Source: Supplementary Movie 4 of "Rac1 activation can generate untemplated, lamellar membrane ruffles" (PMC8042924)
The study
The authors combine lattice light-sheet microscopy, which images whole living cells quickly in 3D, with a photoactivatable form of the small GTPase Rac1 (PA-Rac1), switched on by 445 nm light. They study actin-driven membrane protrusions on the dorsal (upper) surface of cultured cells.

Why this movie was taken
It belongs to the experiments in which the activating light is turned on and off several times on the same cell. The cells are human RPE1 cells transiently transfected with PA-Rac1 fused to mCherry, the likely source of the grey signal; it marks where PA-Rac1 is, not whether it is active. The activating light is given wide-field through the detection objective, independently of imaging. The movie appears to be a single side-on view of one cell, coverslip side down; whether it is a slice or a projection is not stated. The two frames checked show no clock, scale bar or light on/off mark, and the frame interval is not given for this movie.

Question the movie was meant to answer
How, if at all, do the shape and extent of protrusions on the dorsal surface change over repeated rounds of Rac1 photoactivation?

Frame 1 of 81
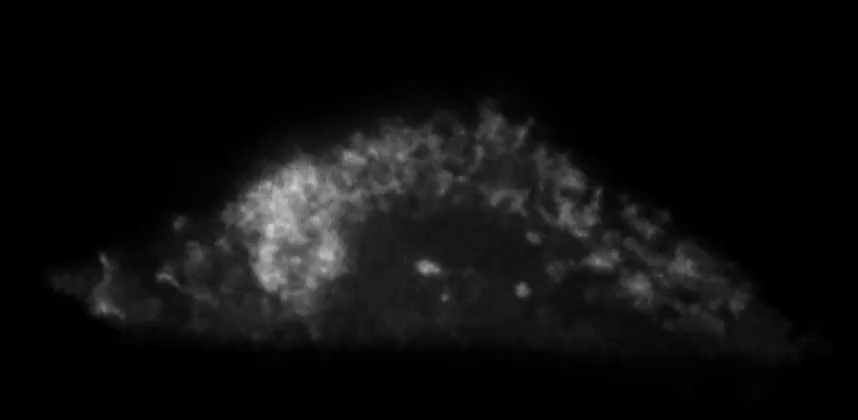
This is a single RPE1 epithelial cell, spread on the coverslip and domed in the middle, expressing PA-Rac1 fused to mCherry. Rac1 is a small GTPase that attaches to membranes by a lipid tail. When active, it recruits the WAVE complex, which turns on Arp2/3 to build branched actin that pushes the membrane out as sheets, called lamellipodia at the cell edge and ruffles on the dorsal surface. In PA-Rac1, a plant LOV domain covers the effector-binding site in the dark. Blue light uncovers it, and in other work the domain returns to its dark state within about a minute [PMC12658306]. Repeated pulses therefore ask whether the dorsal membrane responds and recovers in the same way each time, or whether the response changes with each round.

The cell already has a textured dorsal surface, with short folds and pointed ridges along the crest and down one flank, but no tall sheets. Whether this is basal ruffling or an early response to light is unclear. The study's Supplementary Movie 5 shows what is evidently this same cell with light marks, but at this moment its top view is marked on and its side view is unmarked. PA-Rac1 is concentrated in these folds and in a dense mass beside a dim central region. The dim region is probably the nucleus, crossed by a few small PA-Rac1-rich bodies that may be vesicles. The mass may be Golgi or endosomal membrane, or crowded surface folds. Signal brightness reports where PA-Rac1 is, not its activity.

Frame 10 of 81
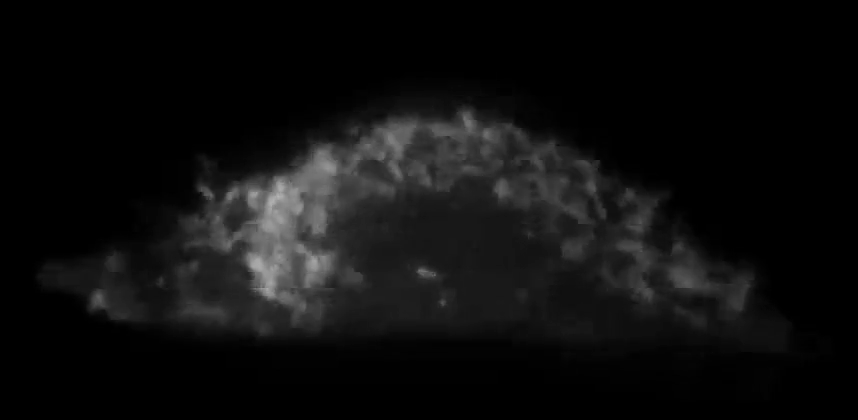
The cell is remodelling its dorsal membrane without changing its overall domed shape, and the activity is picking up on the flank outside the dense PA-Rac1 mass. Folds on the crest change shape throughout the interval. That flank changes little at first, then over the last few frames grows a network of arched folds with a thin tip standing clear of the surface. The opposite flank also becomes more ragged, with folds reaching a little further out.

Arp2/3-built branched actin is probably pushing these folds up while older ones collapse. The marks in Supplementary Movie 5 give no clear onset of light here: its top view stays on until about frame 9, while its side view is marked off from about frame 7. This burst is therefore not a clean response to light coming on.

The dense mass narrows and breaks into lobes, most clearly at the end. Its region loses about a tenth of its signal while the flank outside it and the crest each gain about a fifth, so the cell's total stays nearly constant. PA-Rac1-bearing membrane is being redistributed, or is moving through the imaged plane, rather than simply bleaching. This makes crowded surface folds a somewhat more likely identity for the mass, though internal membrane could also rearrange.

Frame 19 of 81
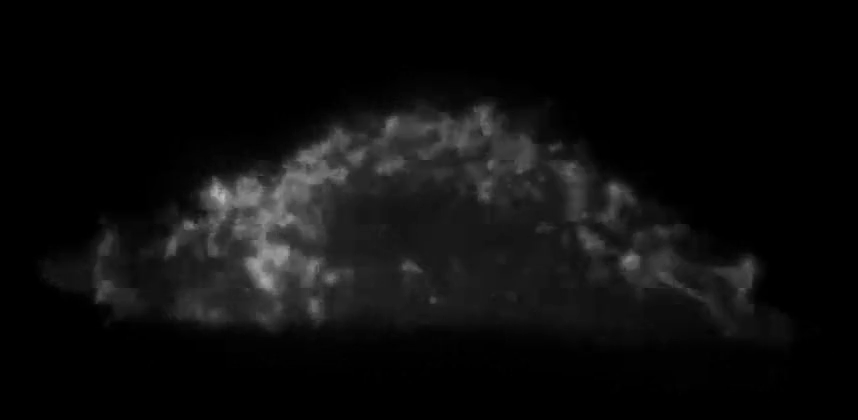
The cell is turning its ruffles over and now raising membrane at both low margins, while the dome and attached footprint stay about the same. The thin tip that stood clear of the flank is gone within a few frames. Folds on the same shoulder then gather into a compact, PA-Rac1-rich knot, and an upright fold appears quickly at that margin late in the interval. On the opposite side, scattered folds give way to longer ridges and a flared, raised edge, and the crest regrows a pointed fold.

Rac1-driven branched actin is probably supporting the new folds as older ones fold back, and the knot may be doubled-over membrane. Both views of Supplementary Movie 5 mark the light off at about frames 11 to 13. After that they disagree, the side view turning on from about frame 14 and the top view staying off. The slow spread to the margins therefore cannot be assigned to activation or to basal ruffling.

The dense mass thins and opens gaps above, while its lower lobe holds its place. It may therefore combine dorsal folds with internal membrane, so the earlier lean towards folded surface fits the upper part better.

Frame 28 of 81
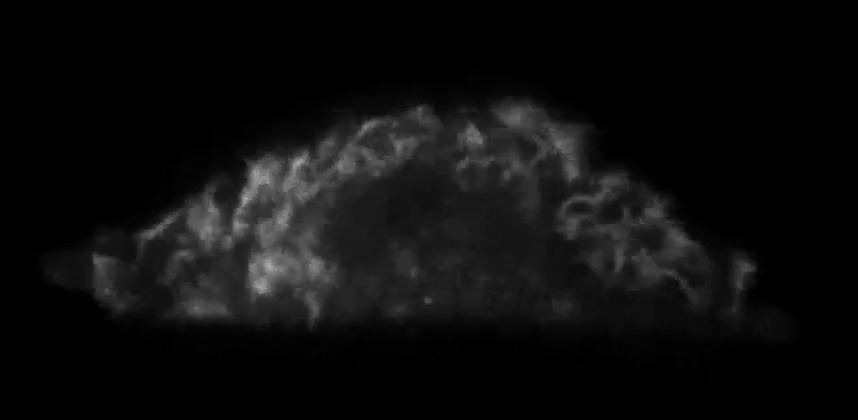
The cell switches from small, crowded folds to broad, curved sheets over most of its dorsal surface, probably because Rac1 has just been activated. At first the folds only shuffle and the knot on the shoulder persists. At frame 24 the whole view brightens for one frame, by about 8%, and then falls back. At the same time point the background around the cell also jumps in Supplementary Movie 5, as stray activating light would produce, and from this moment both of its views are marked on.

About three frames later both flanks and the crest reorganise together. The knotted shoulder opens into tall folds separated by deep clefts, the opposite flank becomes a network of loops, and a broad sheet rises beside the crest. The last frame mostly keeps this pattern. In the full view of Supplementary Movie 5 short folds lengthen into long ridges over the same few frames, so this is a cell-wide response and not a jump in the recording. WAVE and Arp2/3 switched on across the membrane would merge or replace small ruffles with wider sheets in this way.

The upright fold at the far margin shortens, so not every protrusion grows. The dense mass's lower lobe again holds its place, supporting an internal membrane contribution.

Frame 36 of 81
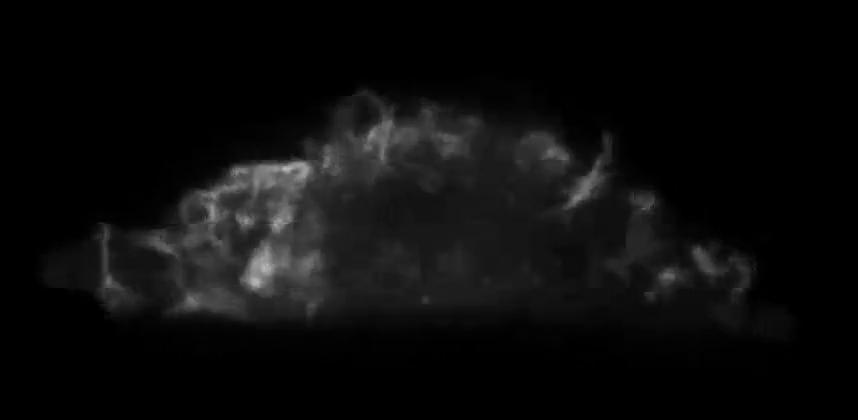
The cell is losing much of its ruffle network on the flank away from the dense PA-Rac1 mass, while new folds rise elsewhere. On that flank, loops first give way to a slanted fold with a small opening, which then becomes one upright blade; its neighbours reduce to isolated patches. PA-Rac1 signal there falls by about a quarter, mostly in the last three frames. The broad sheet beside the crest sinks into a rounded fold. On the opposite shoulder, arched folds draw together into a compact cluster, while a thin loop rises near the crest and the margin fold grows taller. Signal on that side does not fall.

Where folds vanish, actin disassembly is probably outpacing Arp2/3-driven assembly, or folds are leaving the imaged plane. Both views of Supplementary Movie 5 mark the light on until about frame 34. Its top view is off by frame 36, its side view still on, so the late thinning may mark the start of Rac1 inactivation but cannot prove it. The earlier coarsening, from many loops to fewer, longer folds, happens with the light on, so active Rac1 appears to merge ruffles as well as raise them.

The new folds argue against a uniform shutdown. The lower lobe of the mass persists.

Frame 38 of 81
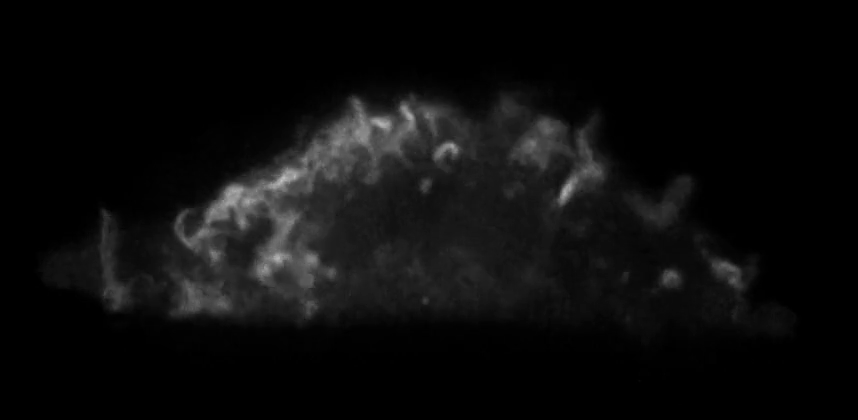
The cell is gathering its ruffles on the shoulder above the dense PA-Rac1 mass into a continuous belt running up to the crest, while the far flank keeps losing membrane. Linked loops merge within a frame into a thicker band, while a curled fold persists at its lower end. Adjacent folds are probably folding back and packing together while Arp2/3 keeps others extended: short folds stand up on the crest, the far blade forks, and a V-shaped sheet flares below it.

Just under the crest, an arched fold becomes a hooked, nearly closed ring. It could be a ruffle curling into a macropinocytic cup, but no uptake is visible.

The two views of Supplementary Movie 5 disagree on whether the light is still on, so growth at the crest beside loss on the far flank could be late activation or early recovery. The flat-topped outline of the cluster in my last note was partly video compression, because a freshly coded, sharper frame replaces it here with linked loops. The mass's lower lobe spreads and dims but stays put, still consistent with some internal membrane.

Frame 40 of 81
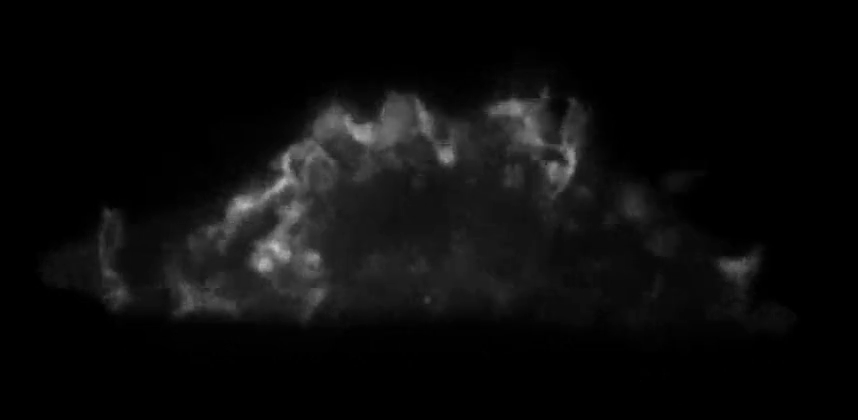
The cell is replacing small crest folds with broader membrane sheets while ruffles lower on both flanks shrink. Within one frame, the short crest folds become two wide, rounded sheets with a PA-Rac1-rich dip between them, and the forked blade on the far shoulder becomes a taller set of folds around an open pocket. The belt I described as gathering is already reopening: its upper part lifts into nested arches and its curled lower end disappears. The V-shaped sheet on the far flank also largely fades. Signal falls by about a quarter on the flank outside the mass and by a smaller amount on the far flank, but rises slightly at the crest.

Arp2/3 is probably extending wide sheets near the crest as actin disassembles lower down. Light is ending about now: Supplementary Movie 5 marks it off from about frame 36 in one view and only after frame 40 in the other. Ruffles may be withdrawing from the flanks first.

The hooked ring is gone, with a slanted fold ending in a bright spot near its place. It may have unrolled or closed, so macropinocytosis remains unproven. The mass's lower lobe stays put but resolves into rounded bodies, consistent with endosomes or curled folds.

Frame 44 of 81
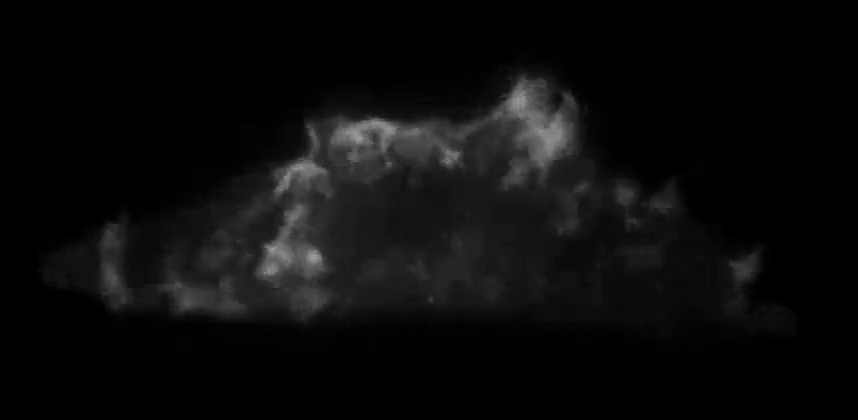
The cell is dismantling the ruffle belt on the shoulder above the dense PA-Rac1 mass while building its tallest folds on the opposite shoulder. The long outer ridge of the belt breaks up abruptly at first, then its remnants fade step by step, leaving a compact arched cap. A thin upright blade rises beside the cap and sharpens. The two rounded crest sheets sink into a low, crumpled band, while the folds around the open pocket fill in and rise higher, joined to the crest by a sloping ridge.

By frame 42 both views of Supplementary Movie 5 mark the light off, so the belt's loss and the sinking crest sheets fit a fall in Rac1 activity, with branched actin disassembling faster than it is built. The folds that still rise on the far shoulder may be membrane gathering there as its neighbours collapse, or actin left over from the activated period. On the far flank, a thin protrusion appears and is replaced by a short pointed fold, another sign of rapid local turnover.

The mass's lower lobe keeps its place as the belt disappears, strengthening the case that it is partly internal membrane.

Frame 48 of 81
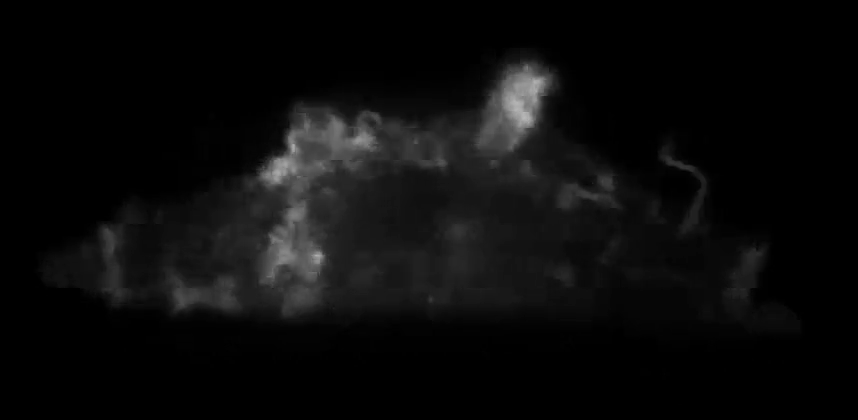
The cell is collapsing its dorsal ruffles into a few large structures while much of the crest between them flattens. On the shoulder away from the dense PA-Rac1 mass, the spread folds draw together within a frame into one tall, compact column. Lower folds still brace it toward the crest until the last step, when they disappear and the column tilts outward. It is probably a ruffle folded on itself, so its strong signal may reflect stacked membrane rather than more active Rac1.

Above the dense mass, the arched cap and nearby crest folds become a basket of loops around dim pockets, which then crumples into a compact cluster. The loops could be macropinocytic cups, but no vesicle is seen leaving.

Lower on the far flank, a faint upright trace precedes a long, curved, thin protrusion. This is probably a sheet seen edge-on, though a filopodium is possible.

The light is marked off throughout in both views of Supplementary Movie 5, so this gathering is a dark-phase event: without active Rac1 to spread them, ruffles draw together instead of simply sinking back.

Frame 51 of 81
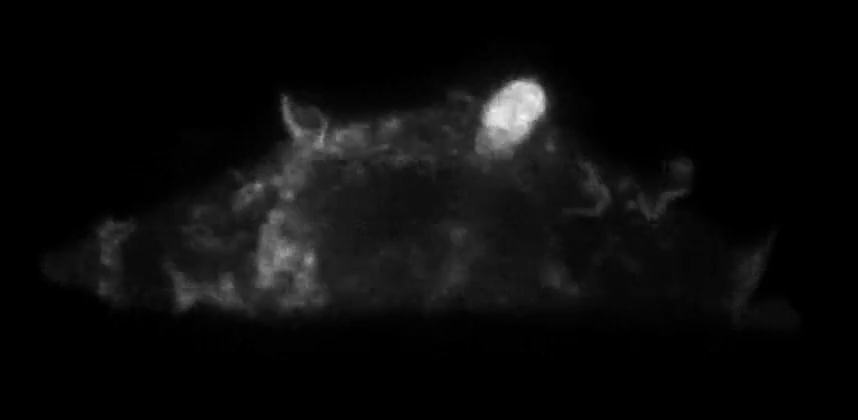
The cell is packing its tallest dorsal protrusion into a smooth, dense body while thinning out the ruffles around it. The tilted column first keeps its ragged outline, then within one frame shortens, rounds up and brightens, ending as an oval cap on a dimmer base. Total PA-Rac1 signal around it rises by more than a quarter in that step, so the column is not merely shrinking: membrane is probably also being drawn in from nearby folds or from outside the imaged plane. The light is marked off in both views of Supplementary Movie 5, so branched actin has probably stopped extending this ruffle, and membrane tension or cortical contraction may be drawing the folds together. Packed membrane would concentrate PA-Rac1 without any change in its activity. A bleb would also be round, but ordinary blebs need not be this strongly labelled.

At that same step, the cluster above the dense mass gives way to a thin-walled cup with a pointed rim, probably a curling ruffle; it does not visibly close. The long curved protrusion on the far flank shortens, then folds into a bent strip, while the fold at that margin sharpens and rises slightly. This bending favours a flexible sheet over a stiff filopodium.

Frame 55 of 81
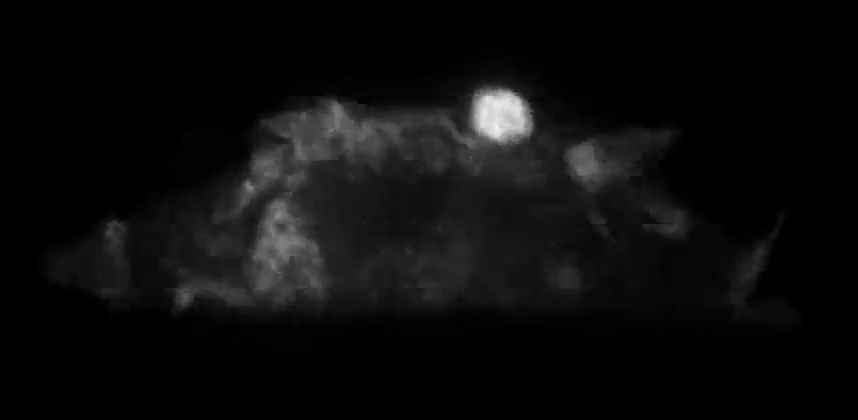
The cell is balling up its tallest protrusion while its other ruffles unfold into broader, fainter membrane. The oval cap first tilts and shortens. It then loses most of its dim base and becomes a rounder body, about 3 µm across, with a thin, streaked flap on its outer side, and by the end the flap is gone too. Its total PA-Rac1 signal hardly changes, so membrane already gathered is being packed more tightly. This flap supports a ruffle folding in on itself over a simple bleb, probably as actin extension stops and tension packs the membrane. Whether the ball is still attached cannot be seen.

Above the dense PA-Rac1 mass, the thin-walled cup opens into a pleated peak and then a wide, low set of folds, which argues against it having closed as a macropinosome. On the far flank, the bent strips give way to a ring joined to a curved sheet. The ring then disappears as the patch beside it brightens and a faint sheet flares outward; it may have collapsed or closed.

The light is still marked off in Supplementary Movie 5 for nearly all of this interval, so ball-up beside spreading reflects local control of what is left of the actin. The margin fold and the mass's lower lobe persist.

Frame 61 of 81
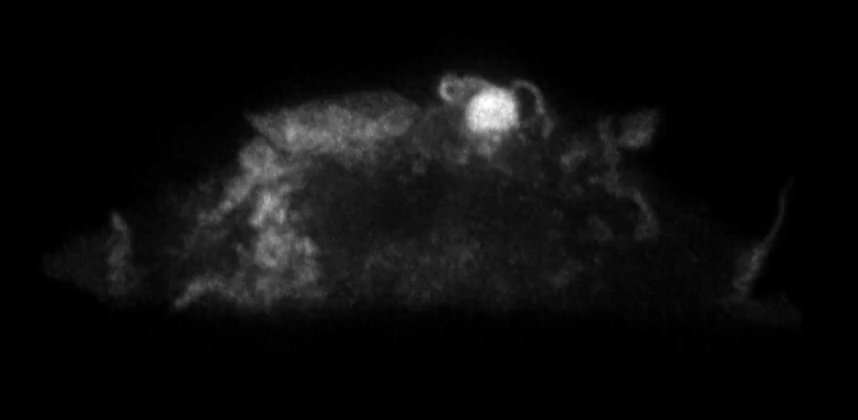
The cell is raising new thin sheets around its balled-up protrusion, so this site has not stopped making membrane folds. A dim lobe swells gradually on the ball's crest side and a small spur appears opposite; by the end, a small ring caps the crest side and a thin arch curves over the outer side. Arp2/3-built ruffles are probably curling here, but cup closure is not shown. The ball shrinks slightly as dim material reappears beneath it, making continued attachment more likely and complete balling-up less so.

Above the dense PA-Rac1 mass, the crest folds merge into a broad, flat-topped sheet. A small loop forms lower on that shoulder, then is lost. On the far flank, the compact patch and flared sheet shrink, leaving thin, branched folds, while the margin fold extends.

The last frame is sharper because of video compression, so the ring and arch may have formed more gradually than they seem; both are present in Supplementary Movie 5 at this time. That movie's side view has no light mark now and its top view is marked off. If the light is off, this growth shows that ruffling can resume without it; a further, unmarked pulse would explain it too.

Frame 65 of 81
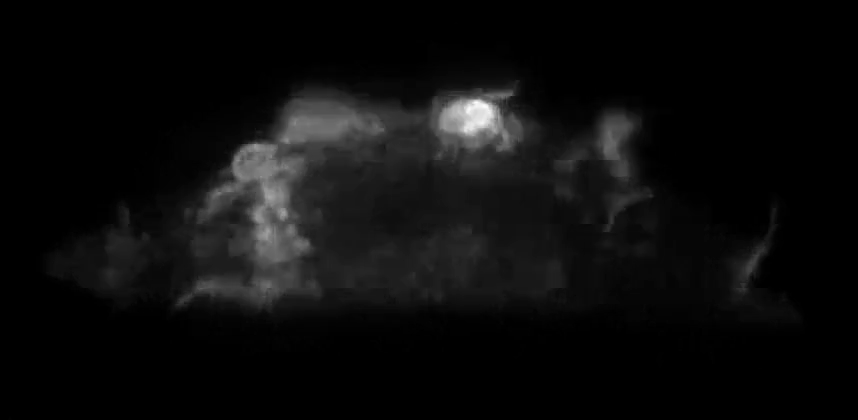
The cell is drawing in the thin sheets around its balled-up ruffle and shortening its broad crest sheet. The small ring beside the ball first fills into a soft lobe while the outer arch persists. Then, within one frame, the lobe and arch give way to a low flap over the ball and a short leaf beside it. The ball flattens and resolves into a bright core with a dimmer lobe on its crest side, which fits several packed folds better than a simple bleb; the sheets may be folding onto it as Arp2/3-driven extension stops.

The crest sheet contracts into a rounded mound. On the far flank, the branched folds become an upright patch above a curved, pointed fold, while the far margin fold shortens slightly. The upright fold at the opposite margin nearly disappears. Above the dense PA-Rac1 mass, a rounded body develops a brighter rim, perhaps a curled ruffle or macropinosome.

Supplementary Movie 5 shows no light switch here, its top view staying off and its side view unmarked, so this wider retraction is more simply turnover. Compression blurs faint membrane in the last two frames, so neither the losses nor their synchrony is secure.

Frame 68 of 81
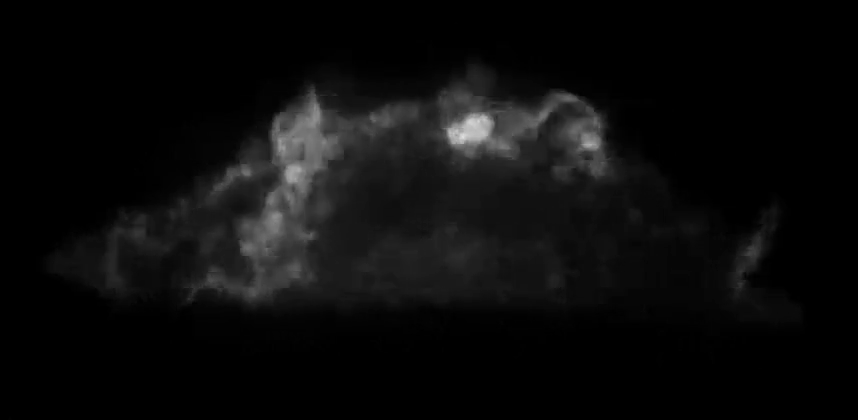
The cell is again extending dorsal sheets, so the retraction in my last note was brief or partly a compression effect. The low flap over the balled-up ruffle lengthens steadily and curves outward into an arch, as expected if Arp2/3 keeps building at its rim while the sheet bends. Meanwhile the far-shoulder patch packs into a bright knob, and the pointed fold below it becomes a slender arch.

Then, within one frame, the dorsal surface reorganises. A wide sheet arches over the knob, which dims and shrinks; it may be the extended flap or a new ruffle. The lower arch disappears and the ball shrinks under a faint plume, as if it were beginning to open. Above the dense PA-Rac1 mass, the crest mound and rimmed body give way to a tall, pointed fold, and thin folds spread down that flank. Losing the rimmed body favours a curled ruffle over a macropinosome.

Renewed Rac1 activation would fit this broad switch, and Supplementary Movie 5 is described by its authors as showing collapsed membrane unfurling when photoactivation starts again. But its marks show no new pulse here, the top view being off and the side view unmarked, and no whole-view flash appears. The far margin fold and the mass's lower lobe persist.

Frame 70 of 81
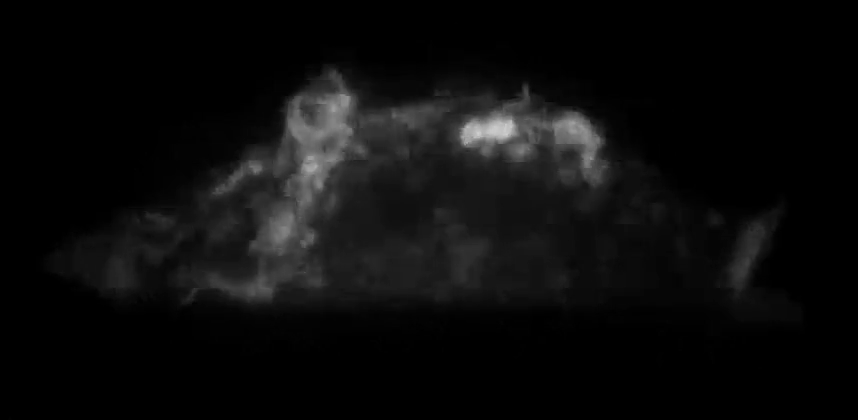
The cell is folding down the sheet it had just raised on the far shoulder while broadening its tall fold above the dense PA-Rac1 mass. Within one frame the arch over the knob collapses into a compact, PA-Rac1-rich cap with a short tail down the flank, and it then holds that form. The knob is no longer distinct and has probably been folded into the cap. Actin extension has probably stopped there, letting tension pack the membrane.

The balled-up ruffle stretches along the crest into a bar about twice as long as it is thick as its plume fades, again fitting packed folds better than a simple bleb. Between bar and cap, a low arch appears and then carries a thin spike, either a filopodium or a sheet seen edge-on.

The tall fold widens around a dim pocket, resembling a cup, but no closure is visible. The far margin fold also broadens, so Arp2/3 is probably still extending membrane elsewhere. This mixture, with no new pulse marked in Supplementary Movie 5, weakens my suggestion of a broad, renewed Rac1 activation. The mass's lower lobe persists.

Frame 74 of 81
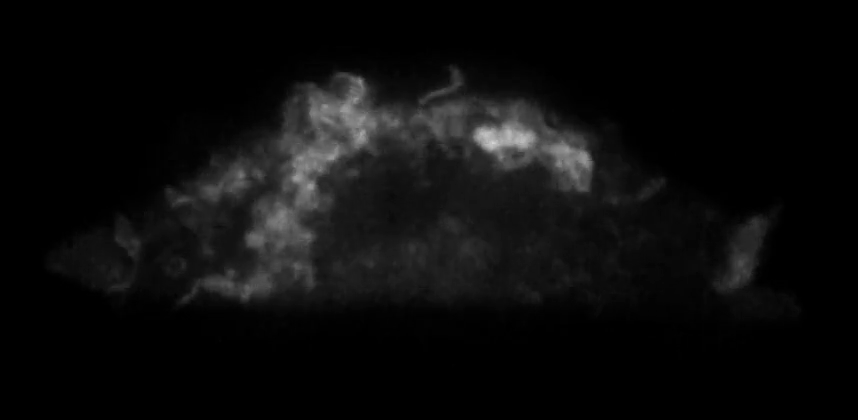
The cell is settling its packed ruffles along the far shoulder while sending up new, thin membrane elsewhere. The PA-Rac1-rich cap slides gradually down the flank and absorbs its tail into a blunt wedge, while the bright bar keeps its shape and faint membrane now bridges the two. Both are probably folded ruffles no longer being extended by actin. The spike between them broadens into a faint pointed flap, favouring a sheet seen edge-on over a filopodium, and is then lost.

Above the dense PA-Rac1 mass, the tall fold's pocket fills without visible closure, and its peak leans toward the crest before splitting into lobes with a curled rim. A small ring near the margin below the mass becomes visible when the picture sharpens one frame before the end, so it may be older than it looks. In the last step, a slender curved protrusion stands clear of the crest, a short one appears on the far flank, and a thin fold sharpens near that margin. These appear between two sharp frames, so compression is a poor explanation. With no pulse marked in Supplementary Movie 5, local Arp2/3-driven extension is the simplest cause, though an unmarked late pulse is possible. The far margin fold shortens and thickens.

